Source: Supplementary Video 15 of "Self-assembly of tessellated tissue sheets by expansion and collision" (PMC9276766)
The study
The authors pattern cultured epithelial monolayers with silicone stencils on collagen IV-coated plastic dishes, remove the stencils so the sheets can grow outward, and film what happens when neighbouring sheets meet. They vary sheet shape, size, cell density and cell type.

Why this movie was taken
It belongs to the part on sheets of different cell types. Two rectangular human breast monolayers, prepared at the same size and cell density, are placed side by side with a gap between them: MCF10A (benign mammary epithelial line) on the left, green, and MCF7 (malignant, non-invasive breast cancer line) on the right, magenta. The colours come from CellBrite membrane dyes applied before seeding; they mark which sheet a cell came from, and the dye dims as cells divide and spread. Grey is phase contrast, 4x objective. Imaging begins about 30 min after stencil removal. One panel; one frame every 20 min; the printed clock runs from 0 to 2800 min. Scale bar 1000 µm.

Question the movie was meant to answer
How do the outer edges of the two sheets and the boundary between them behave over time when the cell types differ?

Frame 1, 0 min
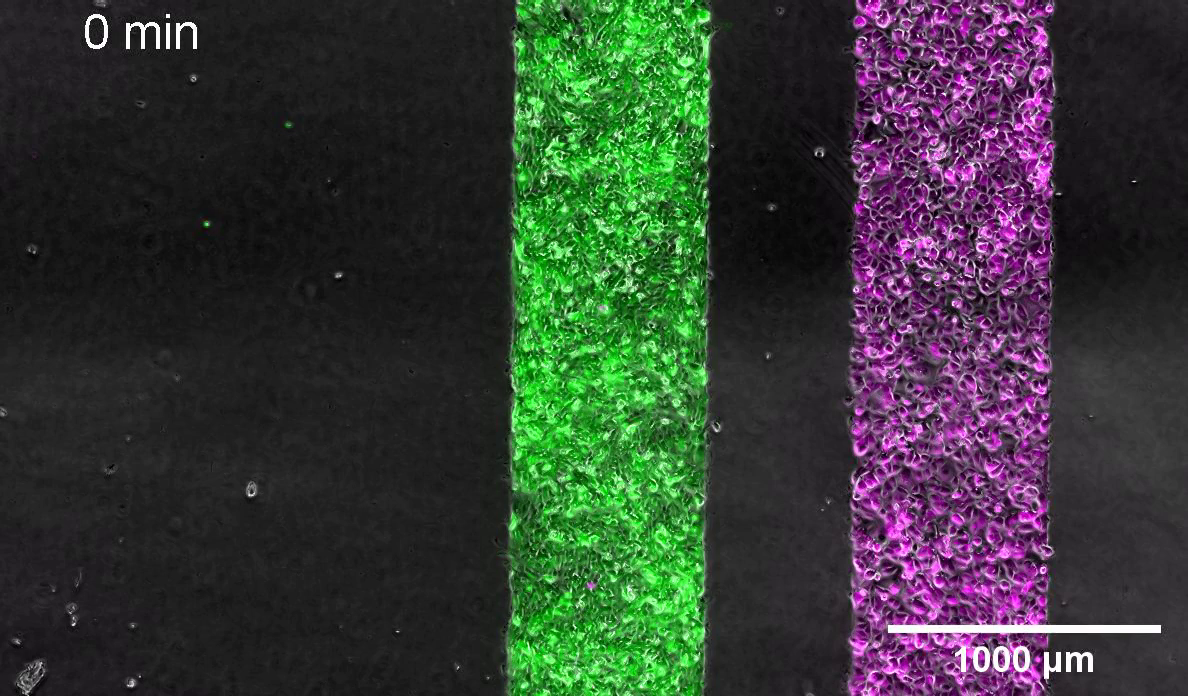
Two epithelial sheets of different origin face each other across bare collagen IV: benign MCF10A mammary cells and malignant but non-invasive MCF7 cells. In such sheets, cadherin junctions couple neighbouring cells mechanically while integrins grip the matrix. Losing the stencil gives the edge cells a free side, and in other epithelia they respond by extending lamellipodia, pulling followers along and easing crowding behind them, with division adding cells over the following days. Each sheet here has one edge facing open substrate and one facing the other cell type, so the experiment can compare free expansion with what happens on contact, where the sheets could stall, push one another back or mix. The membrane dyes record which sheet a cell came from.

About 30 min after release, neither sheet has visibly begun to spread. Both are confluent strips roughly 700 µm wide, with a cell-free gap of about 500 µm between them, and their edges are still the straight lines set by the stencil, without obvious leader cells. The cell types already differ: MCF10A cells form a fine-textured, tightly fitted layer, whereas MCF7 cells look rounder, with bright phase halos that suggest they are thicker and less spread. Equal starting size and density mean later differences should mostly reflect cell type.

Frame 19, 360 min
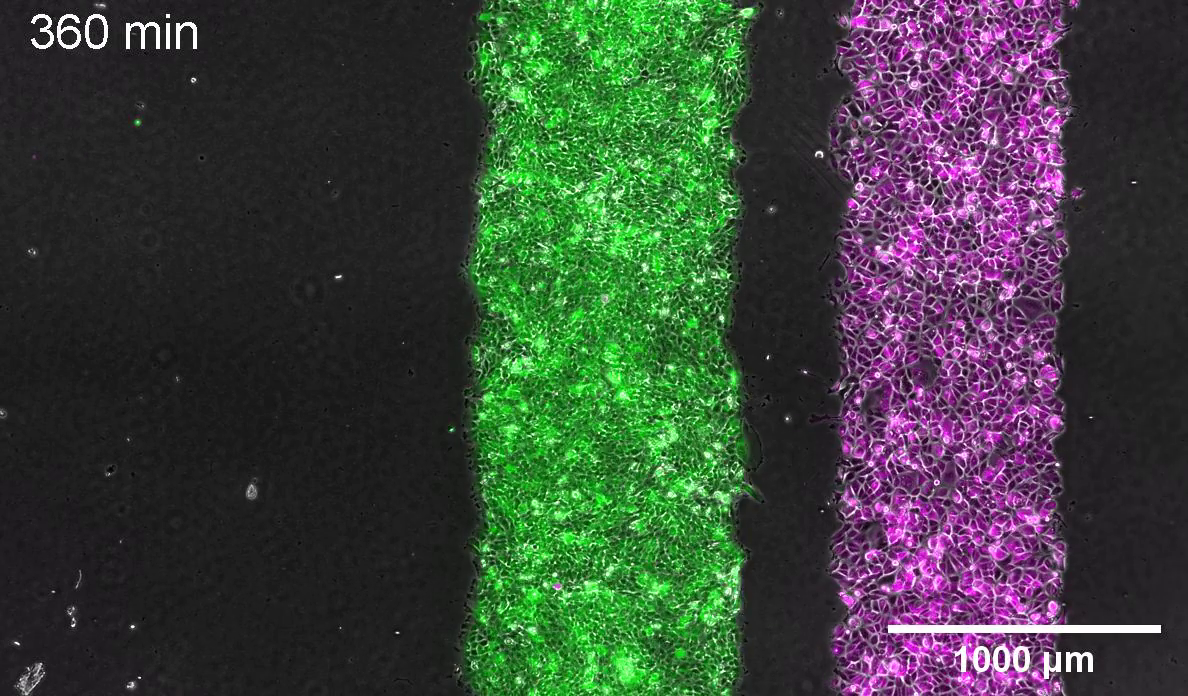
Both sheets are now expanding into the free substrate, with MCF10A already well ahead. Its strip has widened from about 730 to 960 µm, more than 100 µm per edge, and its advance seems to quicken in the later hours. MCF7 has gained only about 40-50 µm per edge. The gap has narrowed to roughly 370 µm, and the sheets have not touched. Each sheet advances to a similar extent on both sides, so there is no clear sign that either senses its neighbour.

The straight stencil edges have become scalloped, and a few MCF10A cells protrude into the gap, consistent with some edge cells pulling ahead. Six hours is short relative to the usual cell cycle, so spreading and migration probably account for most of the growth. Stronger traction or better-coordinated movement in MCF10A could explain its lead. Cell outlines are clearer, and MCF7 cells look flatter and more polygonal, though an abrupt change in phase contrast after 240 min exaggerates this.

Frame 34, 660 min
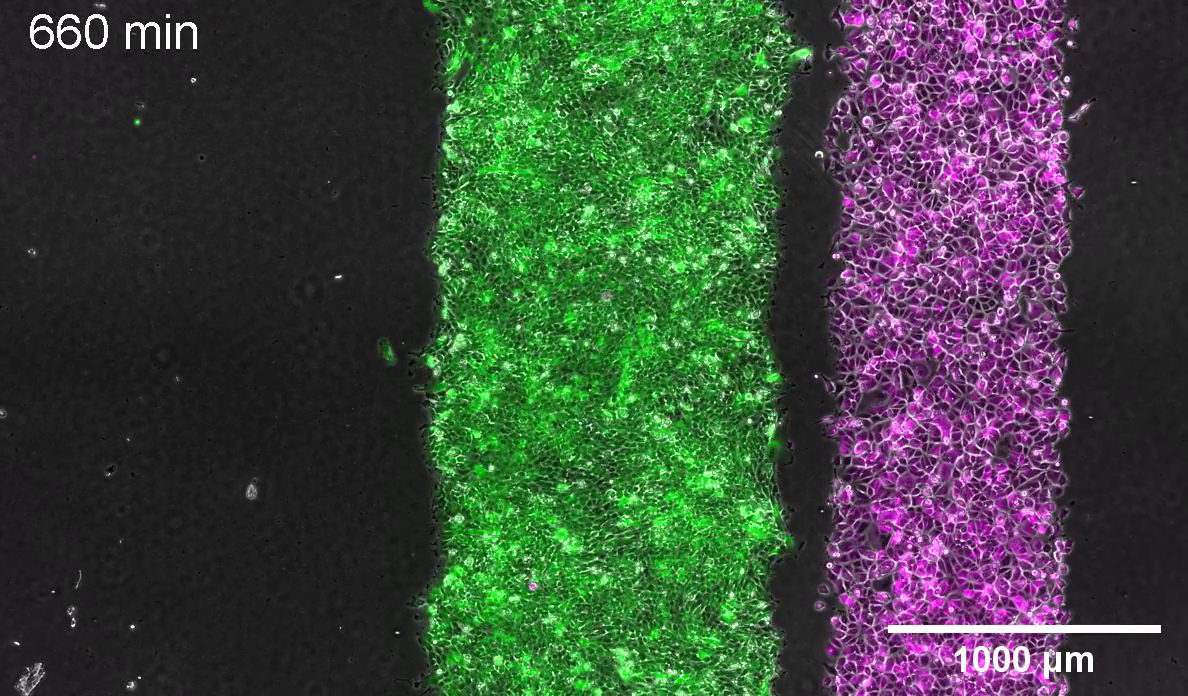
MCF10A has moved from starting up to fast collective expansion, while MCF7 has almost stalled. The MCF10A strip widened from about 960 to 1250 µm, so each edge advanced at nearly 30 µm/h compared with about 20 µm/h over the first six hours. MCF7 gained only about 15-20 µm per edge. MCF10A therefore did most of the work of narrowing the gap to roughly 200 µm, and the sheets have still not met. MCF10A advances equally on its open and facing sides, which again argues against sensing at a distance.

The MCF10A front stays cohesive, so its cells probably move as a coupled sheet. Exceptions are a protruding cell near the top of the gap and one cell that left the outer edge around 600 min and now leads it by over 100 µm. MCF7 cells remain tightly packed, with a few loose at the margin, perhaps because they generate weaker traction. Division may now add to MCF10A growth, but these frames cannot separate it from cell spreading.

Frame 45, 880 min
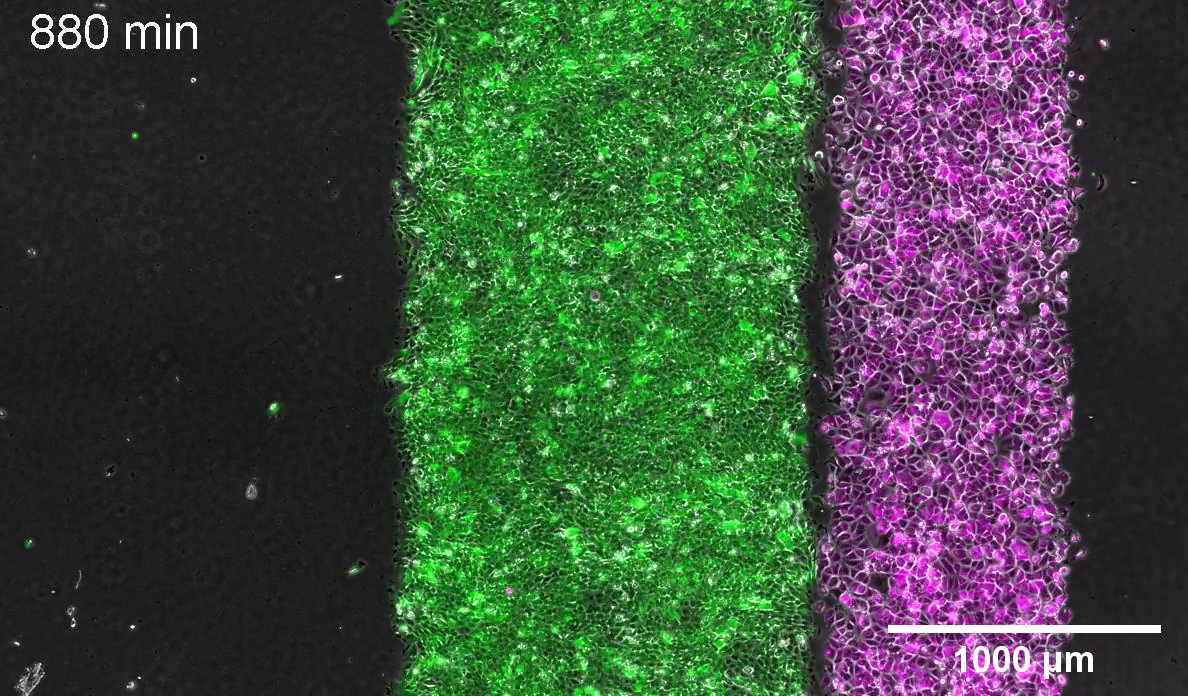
MCF10A continues to expand collectively across its whole width, and its facing edge has now nearly reached the MCF7 sheet. The strip widened from about 1250 to 1510 µm, or roughly 35 µm/h per edge, slightly faster than before. Interior cells take part: a speck carried on the sheet, partway between its midline and outer edge, moved about 85 µm outward while that edge moved about 130 µm. Such graded motion fits a mechanically coupled layer that stretches from the front inward, probably with division also adding cells.

MCF7 gained only about 20 µm on its facing side and little on its outer side. The gap is now mostly about 50 µm wide, with possible first contacts at a few points along it, but neither sheet yields or mixes yet. MCF10A has not slowed near its neighbour. The escaped MCF10A cell has migrated over 400 µm, and a second has since separated, so a few cells move faster alone than within the sheet.

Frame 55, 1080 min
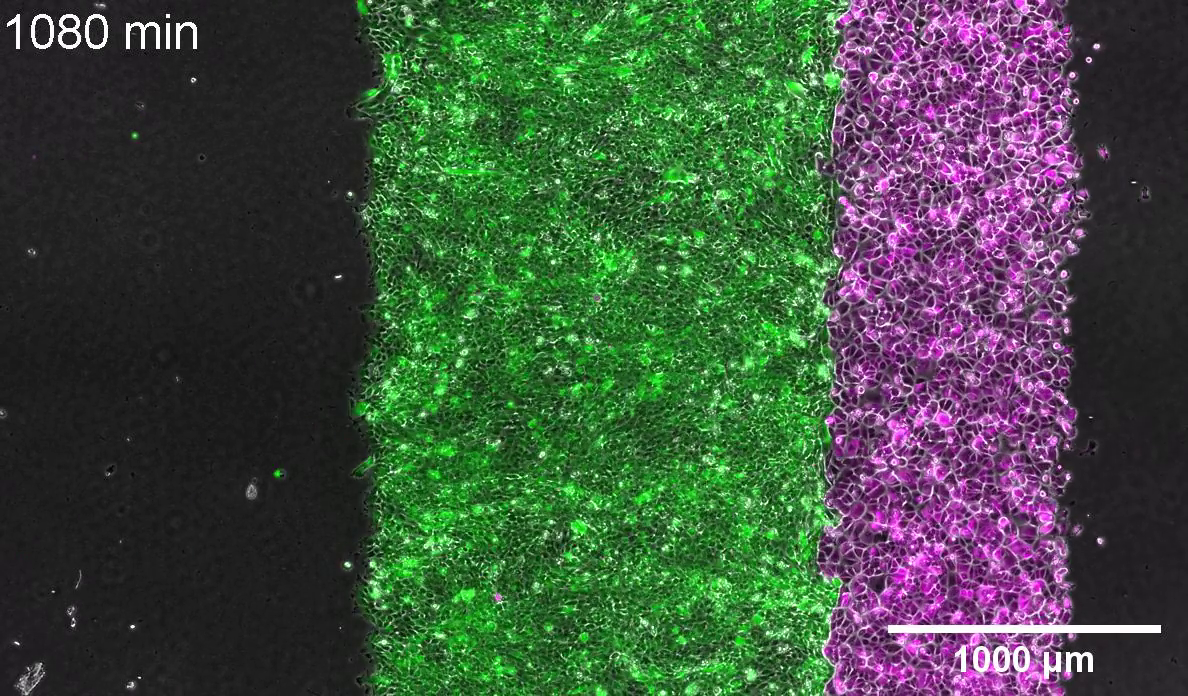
MCF10A and MCF7 have now collided, and the MCF10A sheet is losing free expansion on one side only. The gap closed unevenly, first near the bottom, with contact along nearly all of it by about 1040 min. A sharp, phase-bright interface separates the dye-marked sheets, without visible mixing. The MCF10A facing edge advanced only about 50-60 µm, while its open edge kept going at nearly 40 µm/h, so slowing is local to contact. MCF7's facing edge gave way by roughly 10-35 µm, while its interior and far edge barely moved, so its border cells are probably being squeezed locally. At the bottom, a wedge of MCF10A cells filled a recess already present in the MCF7 edge. A matched MCF10A pair in the same study also stays unmixed, so a sharp interface need not reflect weak cross-type adhesion.

Inside MCF10A, a midline speck stayed put while one closer to the open edge moved about 45 µm outward, supporting graded stretching. Cells facing MCF7 still streamed toward it at over 20 µm/h. The escaped cell crawled back and rejoined the advancing front at about 1020-1040 min, so solitary migration lacks the sheet's persistent direction. A separate rounded cell or fragment then moved away at several hundred µm/h, too fast for crawling, so it probably drifted.

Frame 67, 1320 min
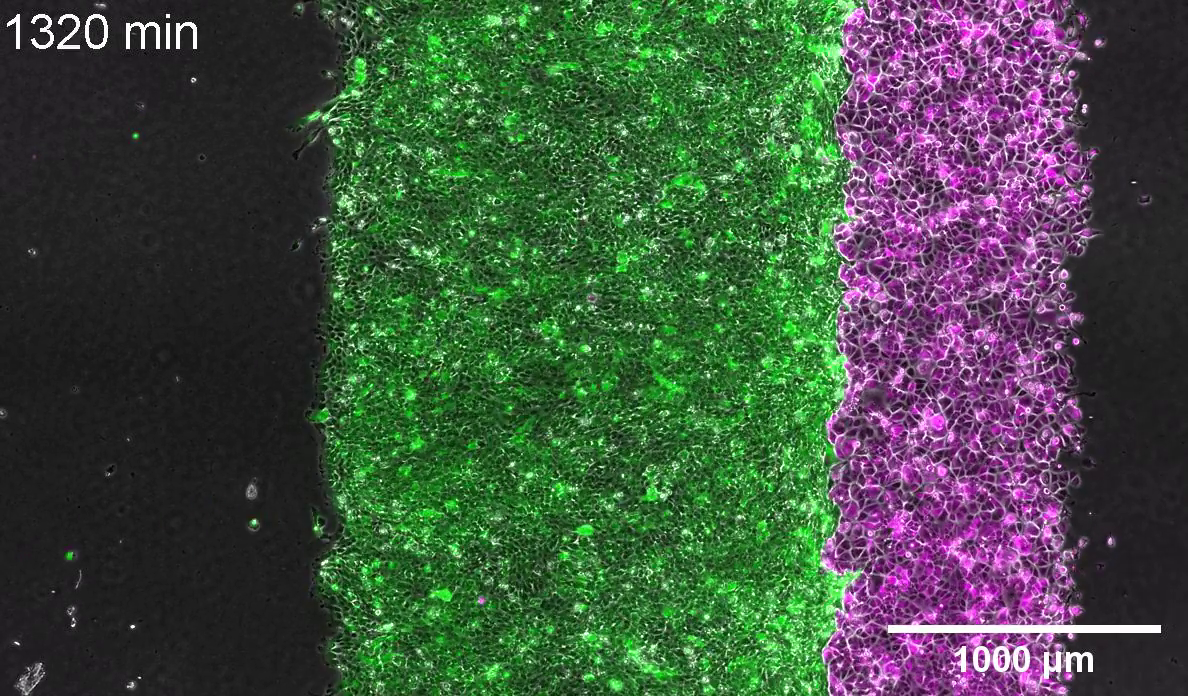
The MCF10A sheet now behaves differently on its two sides: it keeps expanding freely outward while crowding against MCF7. Its open edge advanced about 150-170 µm, close to 40 µm/h, so contact has not slowed the far side. The boundary moved only about 10-40 µm into MCF7 territory, while MCF10A cells within a few hundred µm of it still moved about 60-80 µm the same way. Arriving cells are therefore compacting, as the band of MCF10A dye building up along the boundary also suggests. MCF7's outer edge shifted out by roughly as much as the boundary, but cells about 100 µm inside MCF7 and deeper were not carried along. The push is therefore probably absorbed by squeezing of MCF7's border cells, while its outer rim spreads on its own. The interface is lobed but still unmixed.

Outward motion stays graded on the open side: a mid-sheet speck drifted under 20 µm outward, another nearer that edge about 60 µm. A cluster of elongated cells leads that edge while still attached, like a leader group. A further elongated cell pulled away from the front after about 1200 min, at first joined to it by a long thin process, and crawled ahead. The rounded body ahead of the front sat still for over two hours, then moved hundreds of µm within an hour, too fast for crawling, so it is probably loosely attached and drifting.

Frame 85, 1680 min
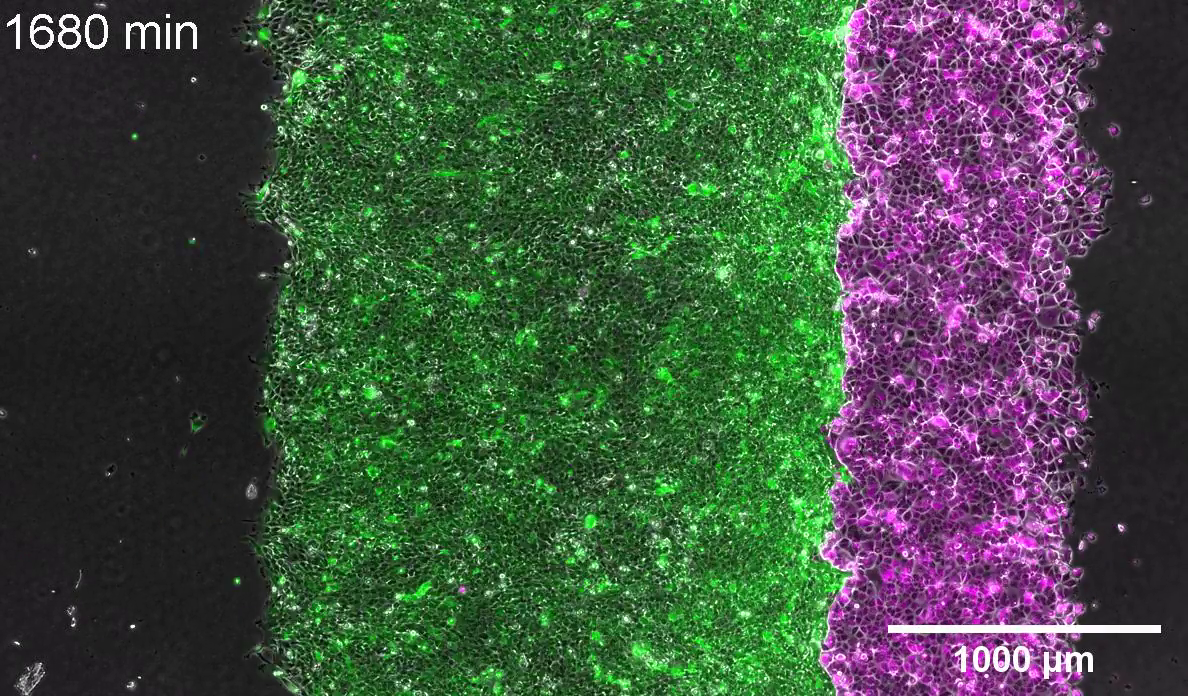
The boundary has nearly stalled, so MCF10A now grows almost entirely through its free side. Its open edge advanced about 200-220 µm in six hours, roughly 35 µm/h, while the interface shifted only within about 20 µm, with no consistent push into MCF7. MCF10A cells beside the boundary stopped moving toward MCF7 early in this interval, and by about 1500 min the standstill reached roughly 300 µm back into the sheet. The band of strong MCF10A dye along the boundary broadened at the same time, so crowding is probably spreading backward from the contact until pressure and adhesion on the two sides are close to balance. The dye-marked populations remain unmixed. A midline speck drifted about 35 µm outward and one nearer the open edge about 70 µm, so outward flow is still graded.

MCF7's outer rim bulges by tens of µm, more in the upper half, with larger, flatter cells. As the boundary stayed put and MCF7's interior hardly moved, the rim is probably spreading by itself.

One leader cell detached, then the front caught up with it. An isolated elongated cell moved steadily at roughly 70-80 µm/h, about twice the speed of the front but mostly along it, so lone cells crawl faster without the sheet's outward direction.

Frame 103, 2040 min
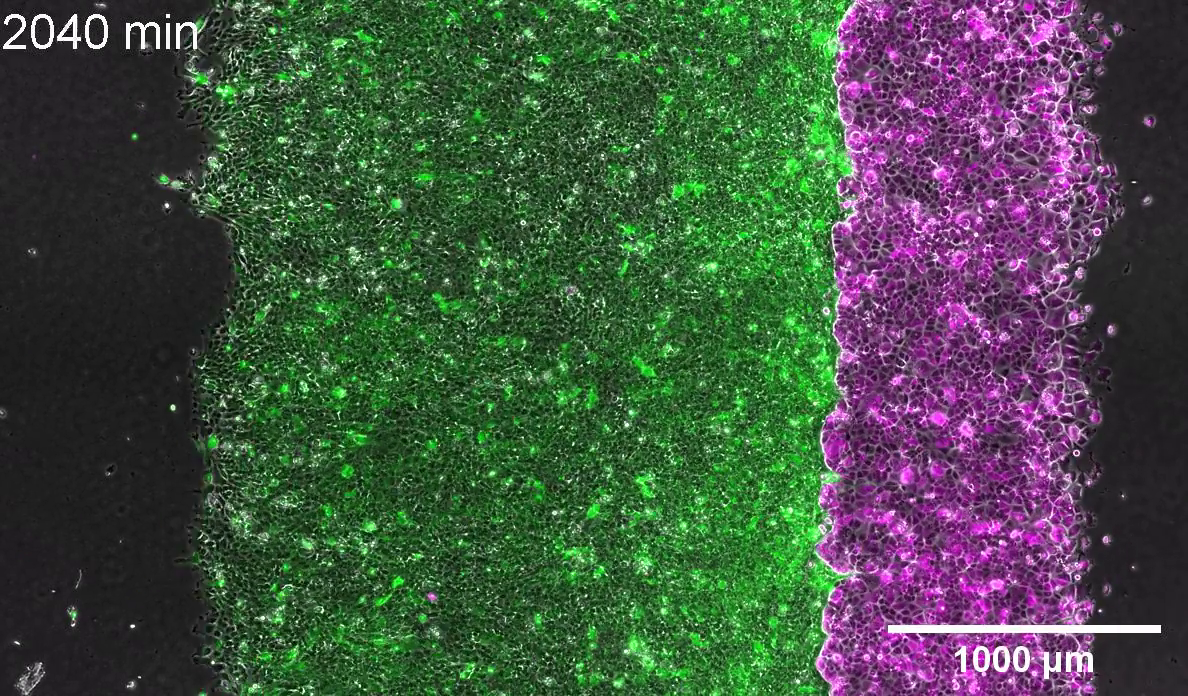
MCF10A is still expanding through its free side, and the boundary has begun to slip back toward it. The open edge gained mostly 180-280 µm in six hours, close to 40 µm/h. The interface stayed put in places but moved about 20-35 µm toward MCF10A along most of its length, with rounded MCF7 lobes bulging that way. Flow beside the contact has reversed: MCF10A cells next to the boundary, which had come to rest, now drift about 20 µm away from MCF7, and those several hundred µm back about 45 µm. The whole MCF10A sheet therefore moves toward its open side, probably drawn by the free front and relieving pressure at the boundary. MCF10A cells also drift slowly away from contact in a matched MCF10A pair from the same study, so MCF7 need not have pushed them. MCF7's outer rim also crept out about 40 µm, so MCF7 seems to be widening slowly both ways by its own spreading or division. The populations remain unmixed.

The MCF10A front is now less even: elongated cells trail a leader-led finger in the upper half, while a bay beside it lags by about 100 µm, probably reflecting uneven traction. A midline speck moved roughly 40 µm outward, others nearer the edge 70-115 µm. The isolated cell only wandered back and forth, and the front caught up with it.

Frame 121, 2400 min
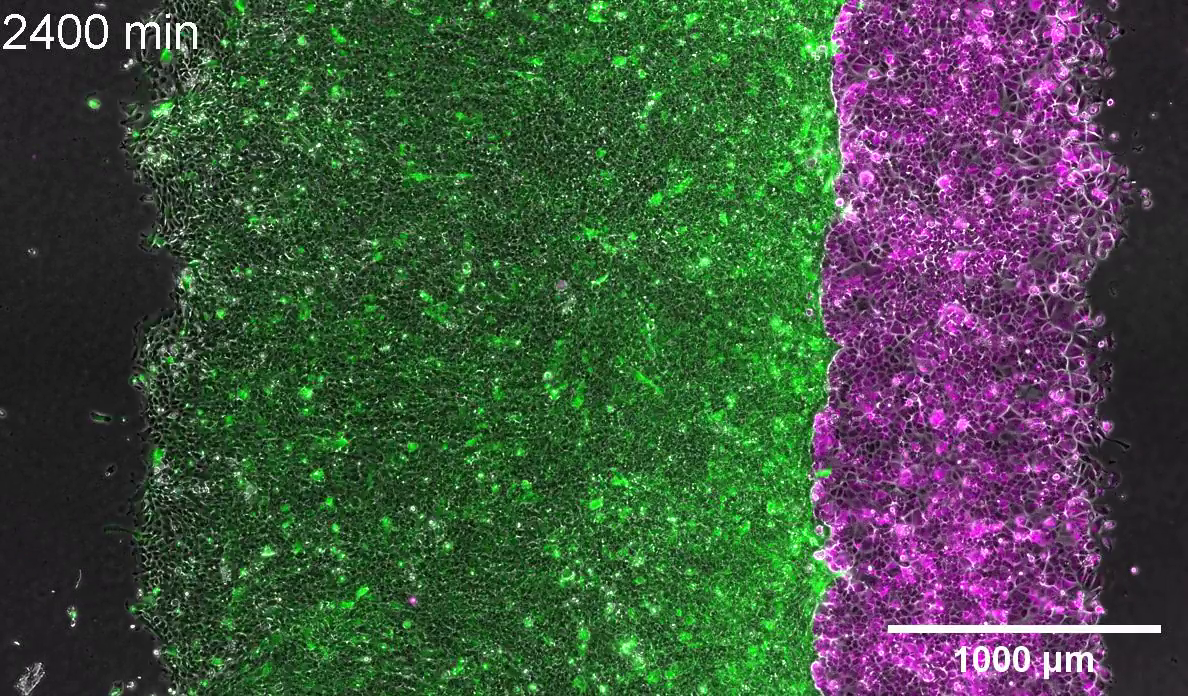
MCF10A keeps expanding outward, while the boundary is now slipping back toward it as MCF7 slowly takes ground. The MCF10A open edge advanced mostly about 200 µm, near 35 µm/h, so the long contact still does not slow the far side. The interface gave way by about 50 µm mid-length but only 0-30 µm elsewhere, and MCF7's outer rim crept out about 40 µm. MCF7 is thus widening both ways, which strengthens the case for its own growth or spreading; MCF10A's outward flow probably also leaves less resistance at the boundary. The dye-marked populations still do not visibly mix.

In MCF10A, a mid-sheet speck moved about 35 µm outward, one farther out 65 µm and one near the edge 130 µm, so flow remains graded. The lagging bay shrank to a narrow notch as elongated cells advanced along its sides and its base also moved forward, suggesting coordinated migration evens out the front.

